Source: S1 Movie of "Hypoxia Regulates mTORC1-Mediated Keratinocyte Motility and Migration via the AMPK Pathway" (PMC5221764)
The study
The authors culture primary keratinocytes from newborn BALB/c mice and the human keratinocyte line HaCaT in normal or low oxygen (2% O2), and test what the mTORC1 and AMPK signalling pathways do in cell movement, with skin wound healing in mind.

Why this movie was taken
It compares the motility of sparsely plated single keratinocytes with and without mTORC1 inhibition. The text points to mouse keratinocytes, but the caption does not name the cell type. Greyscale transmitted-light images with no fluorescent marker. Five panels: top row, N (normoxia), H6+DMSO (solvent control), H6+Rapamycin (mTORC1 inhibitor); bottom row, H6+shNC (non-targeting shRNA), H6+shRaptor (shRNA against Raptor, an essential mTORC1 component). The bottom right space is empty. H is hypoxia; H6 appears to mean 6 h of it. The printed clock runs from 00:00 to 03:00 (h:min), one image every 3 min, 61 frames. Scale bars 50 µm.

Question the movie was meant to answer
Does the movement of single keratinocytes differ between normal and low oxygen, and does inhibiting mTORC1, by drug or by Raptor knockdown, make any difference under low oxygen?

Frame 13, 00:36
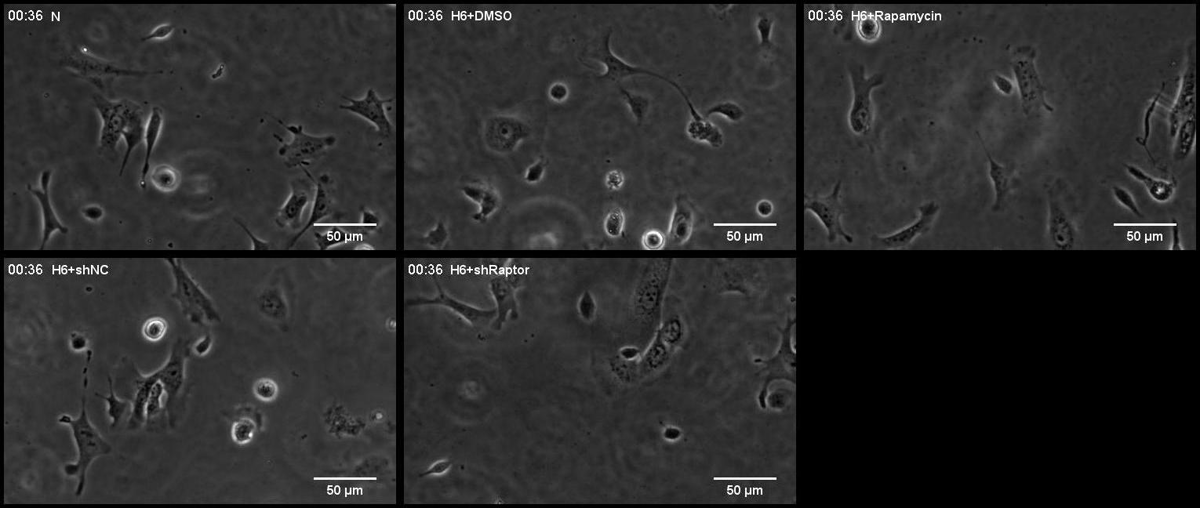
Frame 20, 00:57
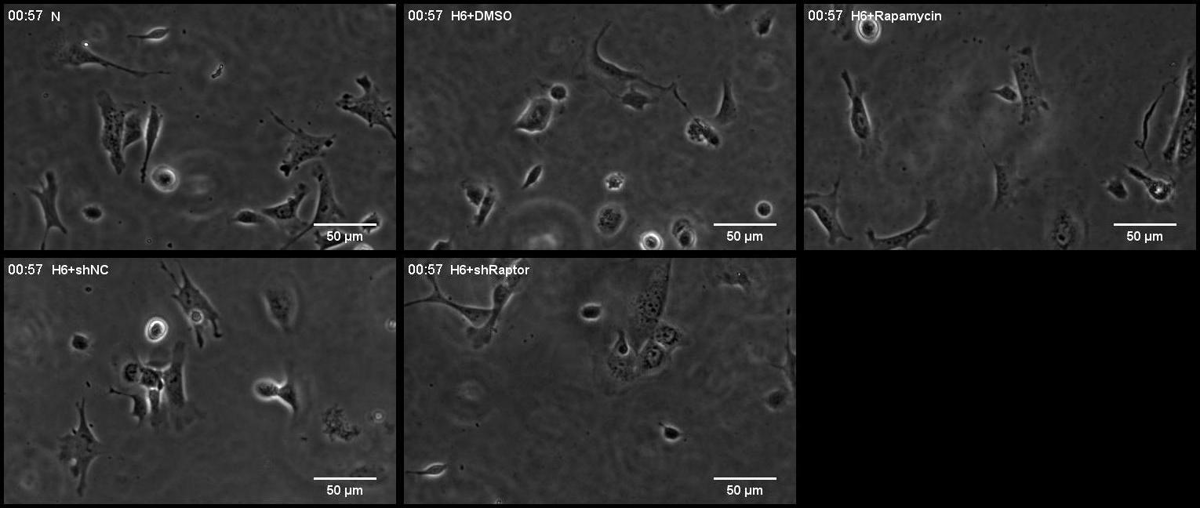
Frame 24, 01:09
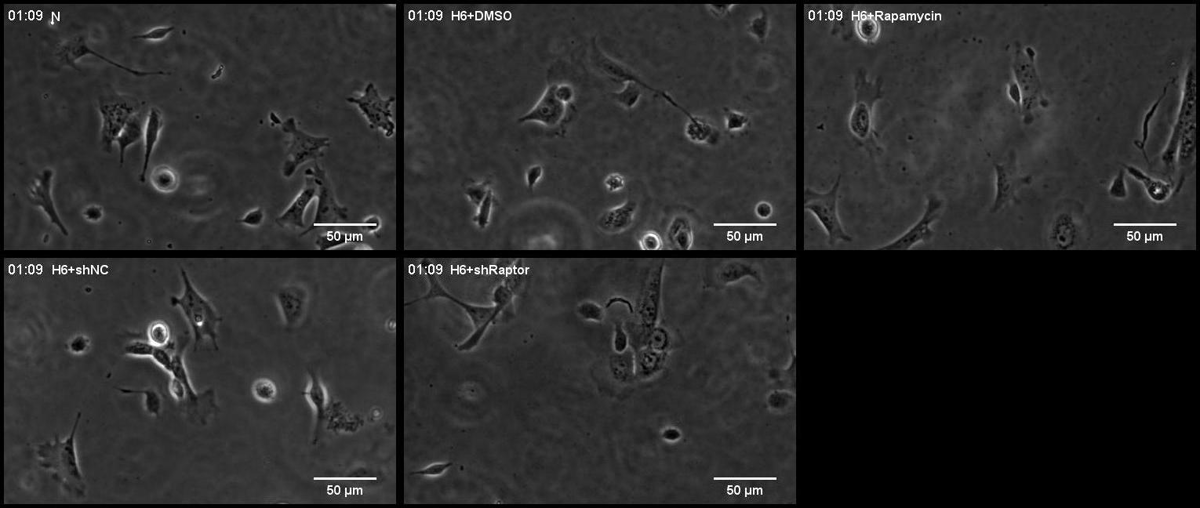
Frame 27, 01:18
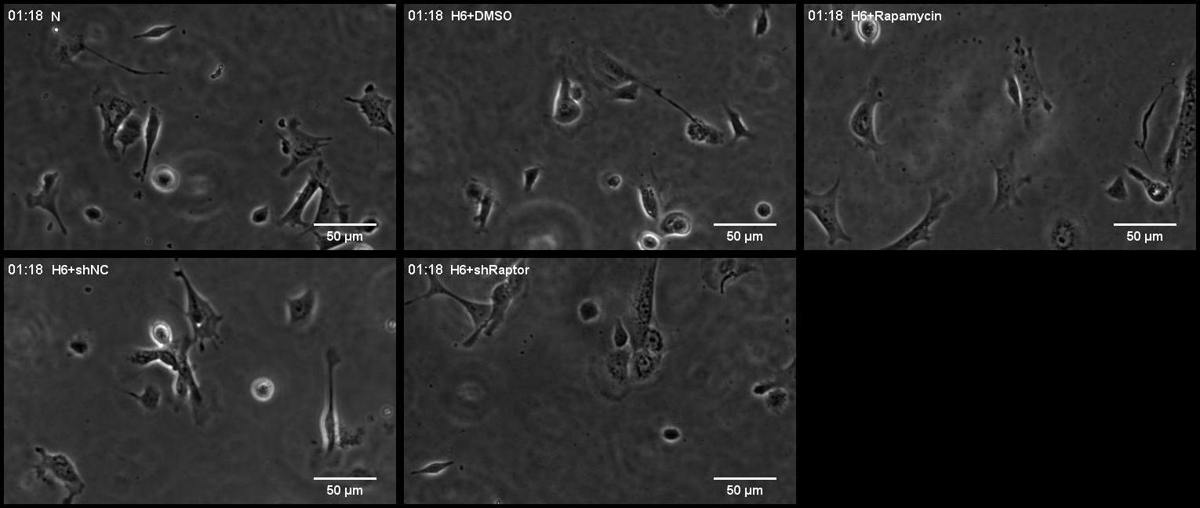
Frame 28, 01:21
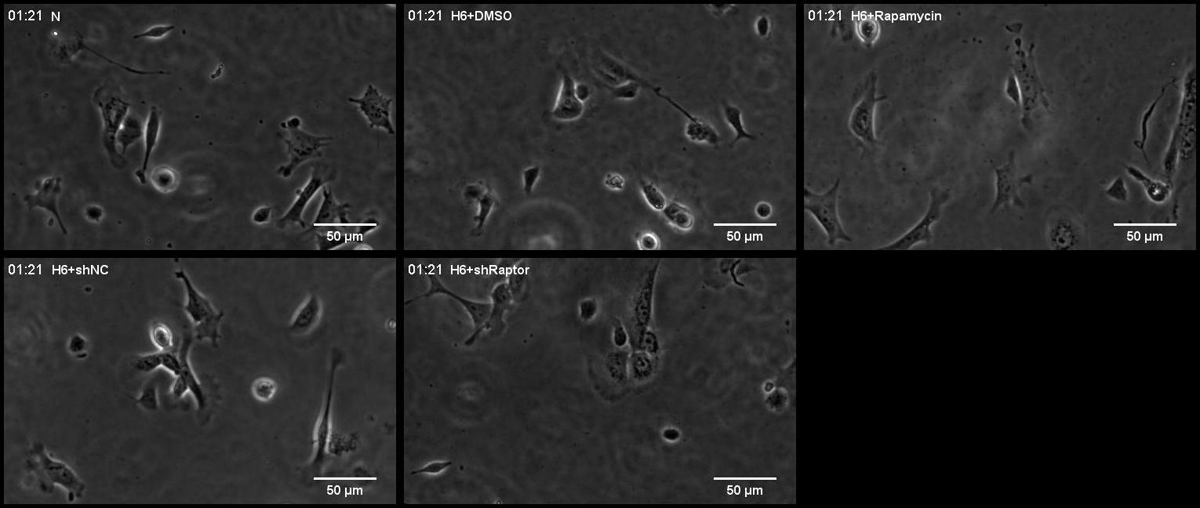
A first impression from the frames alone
A flat keratinocyte may engulf a small neighbour, which then shrinks as a ringed body inside its outline. Seen: a small compact dark cell leaves the cluster edge (00:24-00:30), becomes a teardrop pointing at the flat cell (00:36-00:45) and overlaps it by 00:51. At 00:54-01:00 a sharp ring of roughly 10 µm lies within the flat cell's outline. It shrinks to a small ring with a bright spot (01:06-01:12), then a dot by 01:18, and is hardly visible by 01:24. No small cell is seen leaving, and the flat cell keeps crawling and reshaping. The notes do not describe this. Established: keratinocytes can take up apoptotic bodies and other particles, and cell-in-cell entry (entosis) occurs in some epithelial cells. Inference: the ring could be a phagosome or entotic vacuole that closes and shrinks. Loss of a whole cell's contrast in about 30 min would be fast, so the small cell may be a fragment, or may have flattened on top of or beneath the host.

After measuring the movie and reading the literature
Skin cell may have swallowed a small neighbour
In one of five close contacts examined between a small and a large skin cell, the small one passed inside the outline of the large one and turned into a bright ring that shrank away in about 25 minutes, which could be swallowing, but the film has no depth and cannot rule out that it only lay on top and flattened.

Sparse keratinocyte cultures hold large flat crawling cells and small compact dark ones. In one collision, in the hypoxic shNC control, the first reader saw a flat cell apparently eat a small one. What cannot be tested comes first: the film is phase contrast without depth, so whether the small cell is inside, above or below is unknown, and so is whether it is dying.

What is seen is striking. A dark body about 10 µm across leaves a cluster, becomes a teardrop pointing at the flat cell, and lies within its outline by 00:51. It becomes a complete ring, and the ring's filled area drops from 182 to 19 µm2 in 24 min while its core stays brighter than background from frame 20 on. None of three isolated ringed bodies behaves this way. One keeps its size for 48 min. The other two turn dark again, and lose bright area only as their cores darken. So the shrinkage is neither focus nor ordinary re-flattening as seen here.

Three results speak against engulfment. First, of five such contacts followed closely only this one shows it; in two, the small cell lay over a flat cell and left unharmed, and in two it stayed at or flattened along the edge. Second, being ringed does not mean being dead or enclosed, since two of three ringed bodies reverse. Third, the first reader stopped at 01:24. As the ring closes, a dark compartment grows beside it, and at 02:15 a compact dark body of 55-57 µm2 with an 88% complete halo stands at the flat cell's edge, close to the 40-59 µm2 of the small cell before contact (a slightly looser threshold). This could be the same cell coming out. Traced backwards, however, it runs into granules and a process the flat cell already had, so it could equally be a retracting tail.

On balance uptake of a small cell or fragment leads at about 40%, overlap followed by re-flattening follows at about 30%, and temporary internalisation or a plain vacuole take about 10% each. These weights are judgement, from a single event.

The paper measures speed and wound closure and does not show the event. The nearest work opened is entosis in adherent tumour cells, where inner cells are degraded or leave over many hours; keratinocyte uptake reports opened concern beads and melanosomes. If uptake is right, the target size and the speed are what is new. One event in one panel says nothing about hypoxia or mTORC1.

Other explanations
1) Overlap, rounding and re-flattening, then standing apart at 02:15, about 30%. For: overlap and release in 2 of 5 contacts; 2 of 3 ringed bodies turn dark again; dark compartment appears as the ring closes, and its halo at frame 46 is near that of a free small cell. Against: here the ring shrank while its core stayed bright, unlike both reversing bodies; the dark compartment traces back to host granules and process present before, so it may be the host's own retracting tail. 2) Temporary cell-in-cell with release, about 10%: known in MCF7 (4 of 13), but stages there last hours. 3) Host macropinosome or vacuole that shrank while the small cell spread beside it, about 10%: fits a shrinking bright ring; against, the ring holds a dark body at frame 18 (core 0.63-0.67 x background). 4) Fusion, floating off or other, about 8%: no positive evidence. 5) Drift, focus or splice artefact, about 2%. Entosis ending in death is disfavoured by speed.

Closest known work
Nearest opened: PMC5624876 (passages), entosis in adherent A431 and MCF7 by time-lapse, 9 of 13 inner MCF7 cells degraded and 4 of 13 left; same: one cell in another in adherent epithelial culture; differs: tumour lines, SEM proof, stages of about 1, 7, 3, 3 and >24 h. PMC6193413 (passages): HaCaT take up 0.5-1 µm beads; differs: no whole cells. PMC11235971 (review, passages): lists keratinocytes among wound phagocytes, evidence given mostly beads and melanosomes. PMC7461560 (passages): dermal fibroblasts take up apoptotic melanocytes. PMC10837083 (not opened, abstract start): gut epithelium engulfs infected neighbours. Left as new, if uptake is real: a whole-cell-sized target in a primary-type keratinocyte followed live with clearance in under 30 min. Only 8 searches were made.

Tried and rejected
My first version favoured overlap with re-emergence (60%). Two later tests went against it: back-tracking leads the re-emerging body into host structures, and reversing rings do not shrink while bright. The probability was lowered. Also rejected: ring as proof of death (2 of 3 ringed bodies reverse). Automatic ring-radius fits, the upper-arc fit and peak-to-peak widths were unstable after about frame 21; filled bright area is used. The auto-track numbers in a check locked on halos and are not used. At threshold 0.75 the back-track merges with the host process, so it cannot separate the two.

